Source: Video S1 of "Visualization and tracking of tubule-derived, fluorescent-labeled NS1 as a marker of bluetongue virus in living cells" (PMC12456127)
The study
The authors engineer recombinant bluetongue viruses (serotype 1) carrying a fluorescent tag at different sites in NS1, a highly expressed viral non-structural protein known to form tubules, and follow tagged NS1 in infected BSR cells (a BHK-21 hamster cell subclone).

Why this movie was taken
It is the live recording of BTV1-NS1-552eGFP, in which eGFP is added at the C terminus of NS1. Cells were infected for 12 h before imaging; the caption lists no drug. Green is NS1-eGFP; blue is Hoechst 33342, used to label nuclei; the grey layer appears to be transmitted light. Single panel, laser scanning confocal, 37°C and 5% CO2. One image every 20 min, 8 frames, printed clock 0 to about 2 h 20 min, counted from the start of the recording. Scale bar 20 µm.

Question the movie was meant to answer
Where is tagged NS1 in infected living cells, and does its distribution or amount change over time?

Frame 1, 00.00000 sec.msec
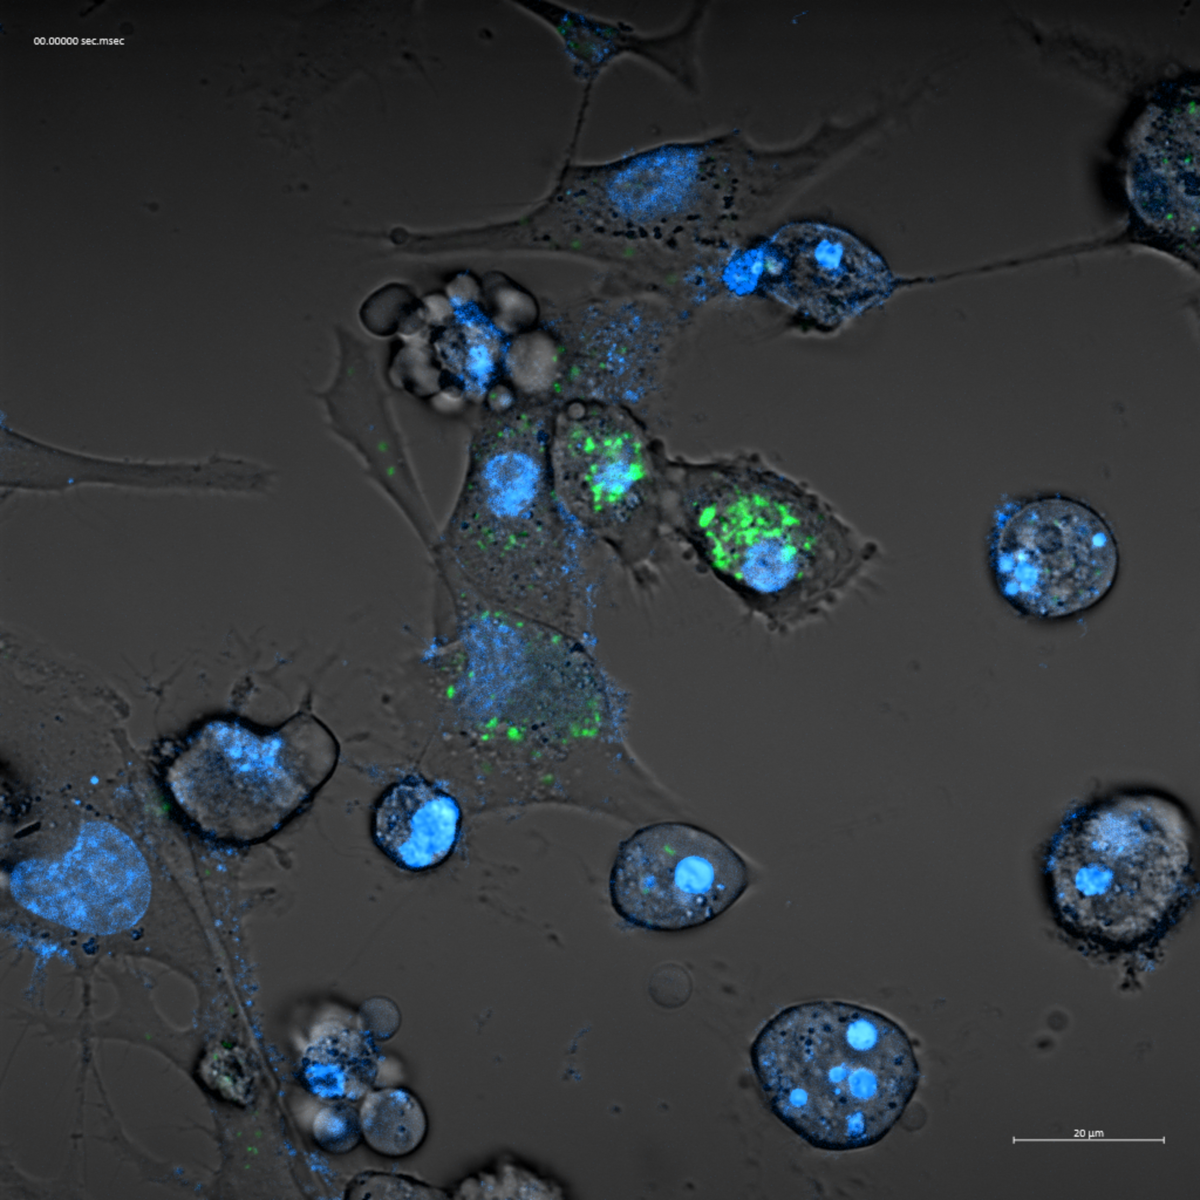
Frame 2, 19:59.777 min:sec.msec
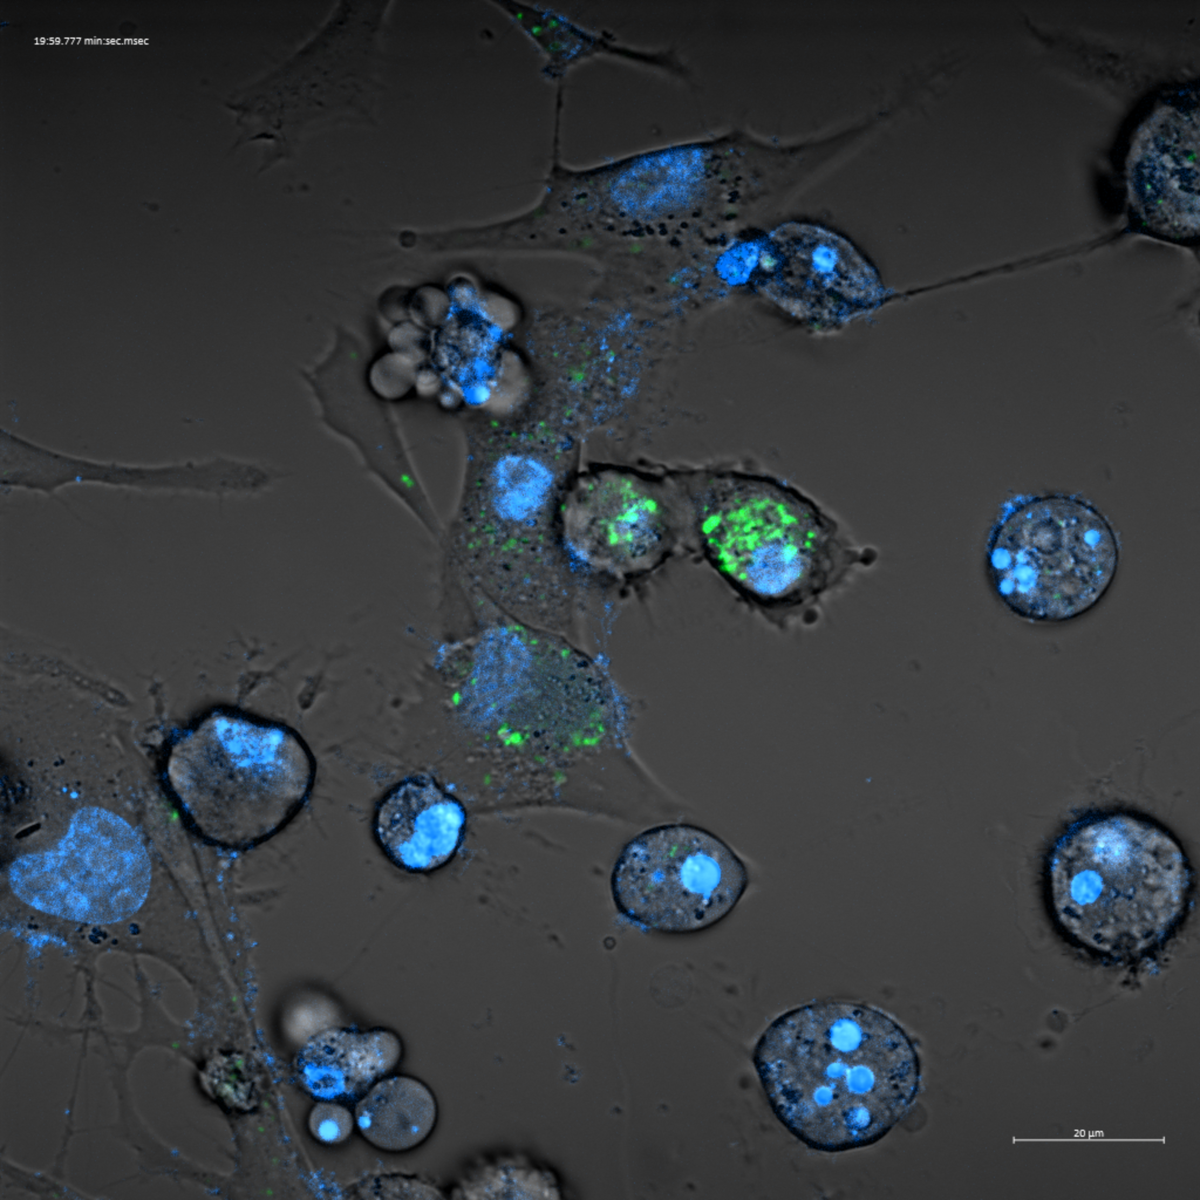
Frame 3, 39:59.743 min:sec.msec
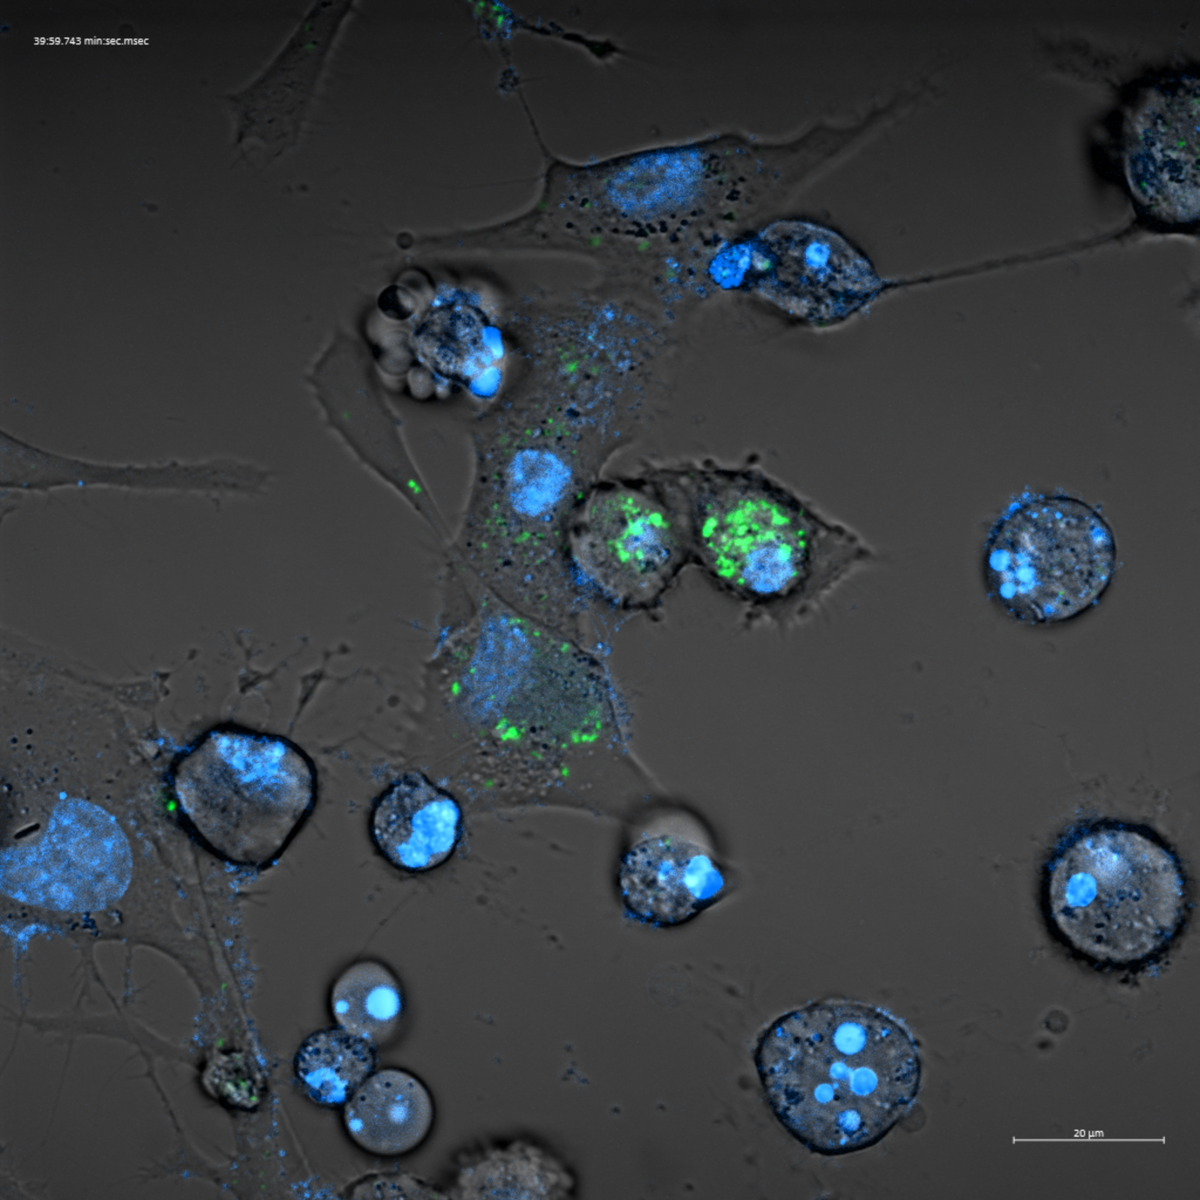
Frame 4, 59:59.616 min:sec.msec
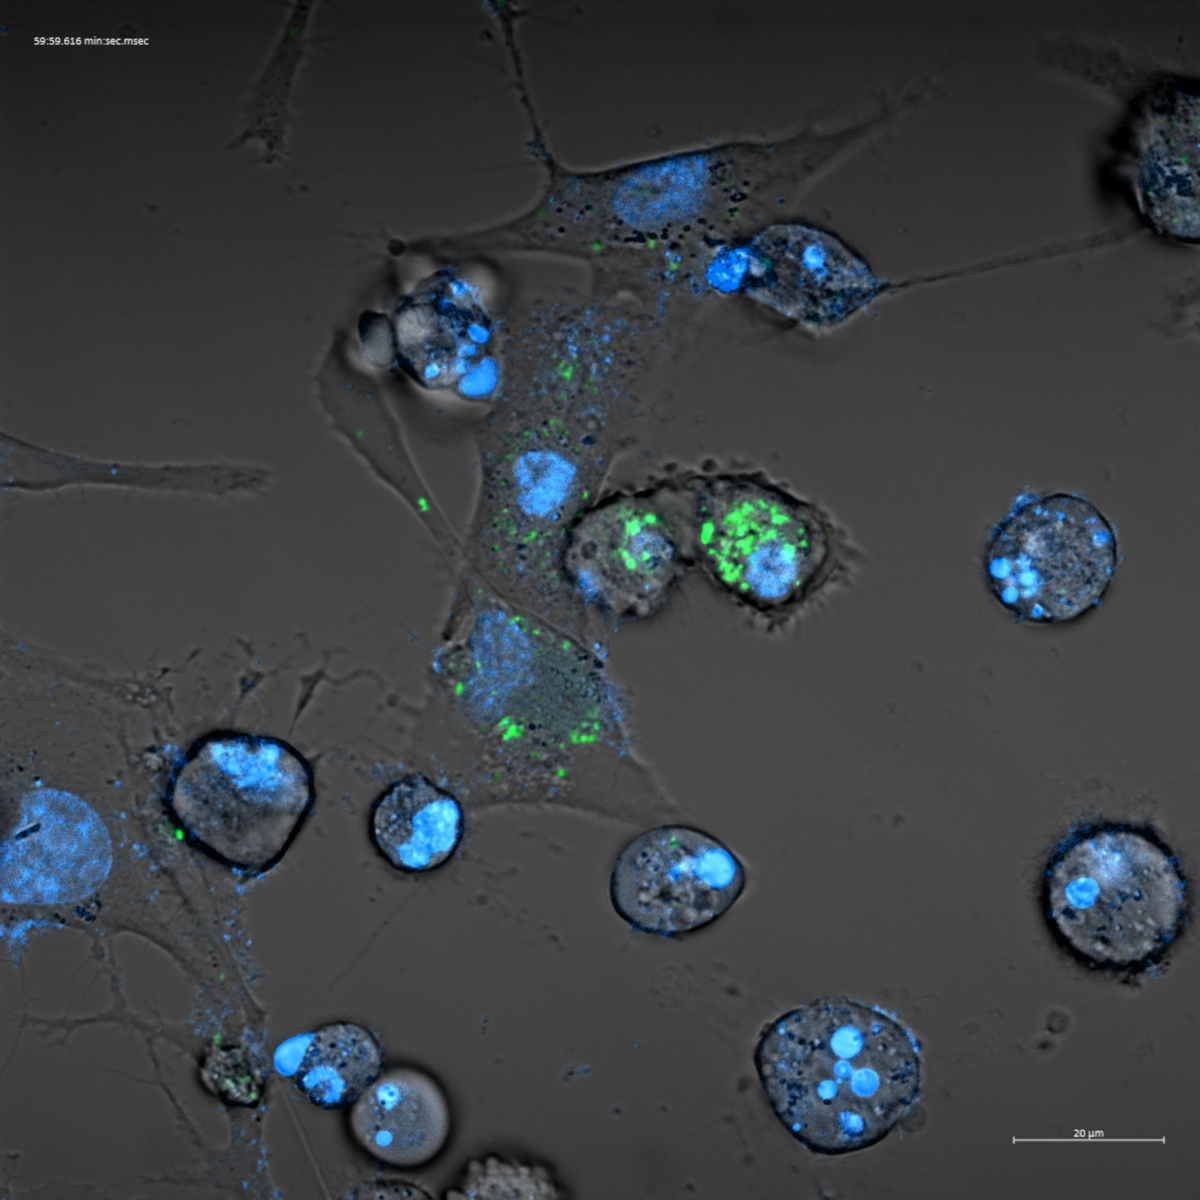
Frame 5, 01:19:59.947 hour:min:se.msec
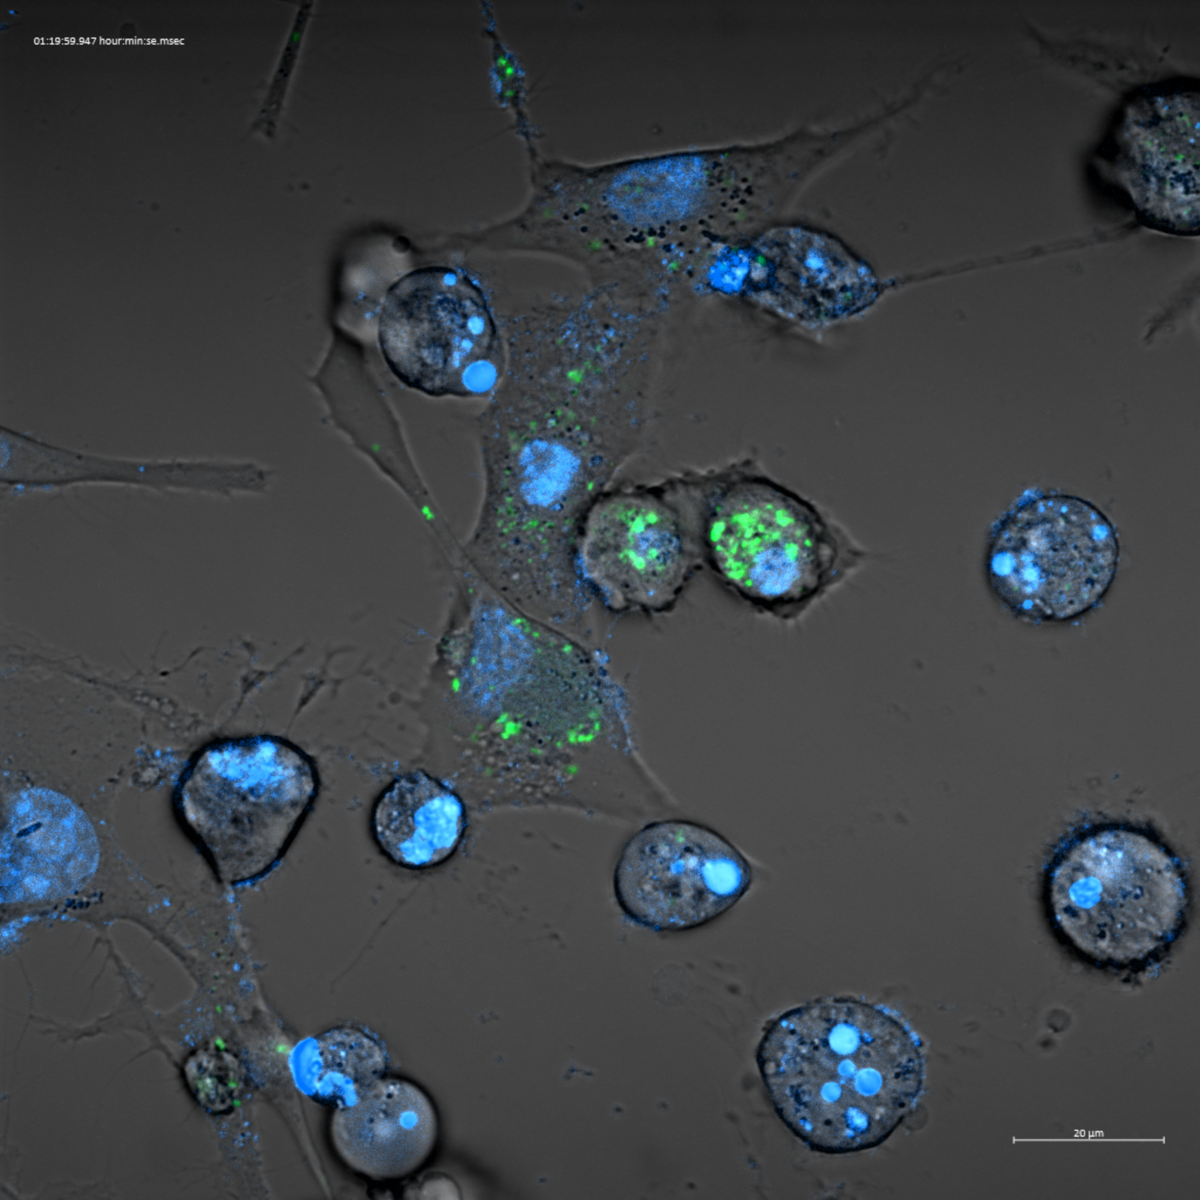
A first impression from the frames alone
Death-like morphology and visible NS1 load do not go together: the NS1-richest cells persist, while NS1-poor cells break down. Seen: the two cells with the most NS1 keep uncondensed nuclei for 2 h 20 min, while most cells with condensed or ball-like chromatin show little or no NS1. Known: bluetongue virus can trigger apoptosis in mammalian cells. Inference: NS1 may be lost or quenched during death, early death may stop NS1 building up, high-NS1 cells may follow a slower course, or bystanders may be dying. The sample is small and in a single plane.

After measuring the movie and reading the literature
Dead-looking cells beside NS1-rich cells hold little NS1
In one small field of bluetongue-infected cells, nine of nine cells that already look dead carry almost no tagged viral protein NS1 while two NS1-filled cells keep intact nuclei for 2 h 20 min, but NS1-rich cells do die in the other movies, so the picture fits ordinary unsynchronised death better than protection by NS1.

The tests that would settle the cause are missing: no mock infection, no death reporter, no second viral marker and no z-stack. What follows is description.

NS1 is the most conspicuous viral protein in these cells, so one might expect the fullest cells to look sickest. In Video S1 they do not. Nine of nine cells with condensed, ball-like or fragmented chromatin hold almost no NS1 (0-0.8 units after removing Hoechst colour), while two adjoining cells hold about 19-26 and keep uncondensed nuclei for 2 h 20 min. The contrast is fragile: two of six intact cells were equally NS1-poor at the start, significance is lost without the pair, and a rounded edge cell and a granular body, both left out of the test, do carry NS1.

The dynamic half of the claim fails. The nine already looked dead when filming began; two progress from blebs to swollen bodies, and none of six intact cells condensed. This movie cannot say which came first.

Video S4, the same virus plus nocodazole, shows the order. Six of six NS1-negative nuclei that stayed in view shrank or collapsed, five of them by frame 10, while the one cell filling with NS1 kept its nucleus to frame 20. That cell then became a ghost by frame 43. Nocodazole may have caused the early deaths, and several of the cells looked granular from the first frame.

Videos S2 and S3 speak against protection by NS1. In S2, two of the three cells with most aggregated NS1 at the start lysed. In S3, both early NS1-bright cells rounded and the brighter blebbed; most NS1-poor neighbours stayed flat, though one rounded. In S2 lysis removed diffuse NS1 and much, but not all, aggregate signal, so loss of NS1 at death remains possible in S1.

The plainest reading, inferred, is an asynchronous culture: some cells die before NS1 accumulates, others are filmed before their own later death. Field choice may add to it, since the authors picked cells just beginning or not yet beginning to glow.

Fig. 5 prints all these fields; the passages I read discuss only NS1 movement, and the supplement holds only legends. The nearest paper opened found apoptosis in VP5-positive HeLa cells and not bystanders, and death of infected BSR cells within days is known. What is left as new is one descriptive, drug-treated example whose cause is untested. I score it low.

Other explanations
Probabilities overlap because causes can coexist.
1. Bystander, handling, dye or light death (25%). For: NS1-negative nuclei collapse in S4. Against: most Hoechst-labelled NS1-poor cells survive S3; bystanders were not apoptotic in HeLa. Needs mock and no-Hoechst controls; none exists.
2. NS1 was present and lost at death (20%). For: in S2 diffuse signal disappears on lysis (medians 72 to 11, 43 to 6), and 1 aggregate-free cell falls from 37 to 6 and would look NS1-negative; aggregate area also drops sharply (21.2 to 4.8%, 38.6 to 14.7%, 15.4 to 2.9%). Against: some aggregate signal remains after lysis, and S1 dead cells show less than that fraction of the pair's level (inference; other tag site, other kind of death, fixed circles).
3. NS1 hidden outside the plane in round cells (10%). Against: dim in frames 1 and 8 despite focus shifts. Needs a z-stack.
4. NS1 protects or slows death (7%). Against: in S2, 2 of the 3 cells highest in aggregate area at frame 1 lyse (38.6% and 21.2%; the 24.7% cell survives); in S3, 2 of 2 early NS1-bright cells round and the brighter blebs. For: 1 NS1-poor cell at the top of S3 also rounds, and the S4 NS1 cell outlasts its neighbours.
5. Aberrant mitosis mistaken for death (5%): published in infected BHK-21; separate balls in blebbed or swollen bodies fit it poorly.

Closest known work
Nearest: PMC3002312 (opened, passages). BTV-1 in HeLa: condensed nuclei and active caspase-3 in VP5-positive cells and not in bystanders. Same: viral protein against death morphology, cell by cell. Differs: fixed cells at 24 h, VP5, HeLa, opposite association. It cites its group's earlier finding that VP2 plus VP5 alone induce apoptosis (that paper not opened), a possible route to death before NS1 builds up.
PMC7409164 (opened, passages): review; BSR cells lyse in 1-4 days and apoptosis occurs at 12-24 h. No per-cell NS1.
PMC3874736 (opened, passages): rounded cells and aberrant mitosis in infected BHK-21, NS1 at centrosomes. No NS1 load against death.
PMC3479040 and PMC10627821: search abstracts only; NS1 boosts viral protein synthesis, and heterogeneous replication of another virus.
Left as new: only a descriptive live example in BSR cells of NS1-negative cells dying before an NS1-positive neighbour, in one nocodazole-treated field.

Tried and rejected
Raw green over nuclei as an NS1 measure: rejected, Hoechst is shown cyan-blue and saturates. 'NS1-rich cells survive': rejected by S2, S3 and the end of S4. Bleaching: rejected, lower-cell green rises 167k to 269k and the rest of the field 269k to 454k; pair green is 650k to 611k with a dip to 541k. A per-cell S2 trace and S4 end-trace script failed and gave no data, so no correlation of NS1 load with death time is claimed; S2 numbers use fixed circles that moving cells partly leave. Searches for the outer-capsid apoptosis and single-chain antibody originals did not return them.

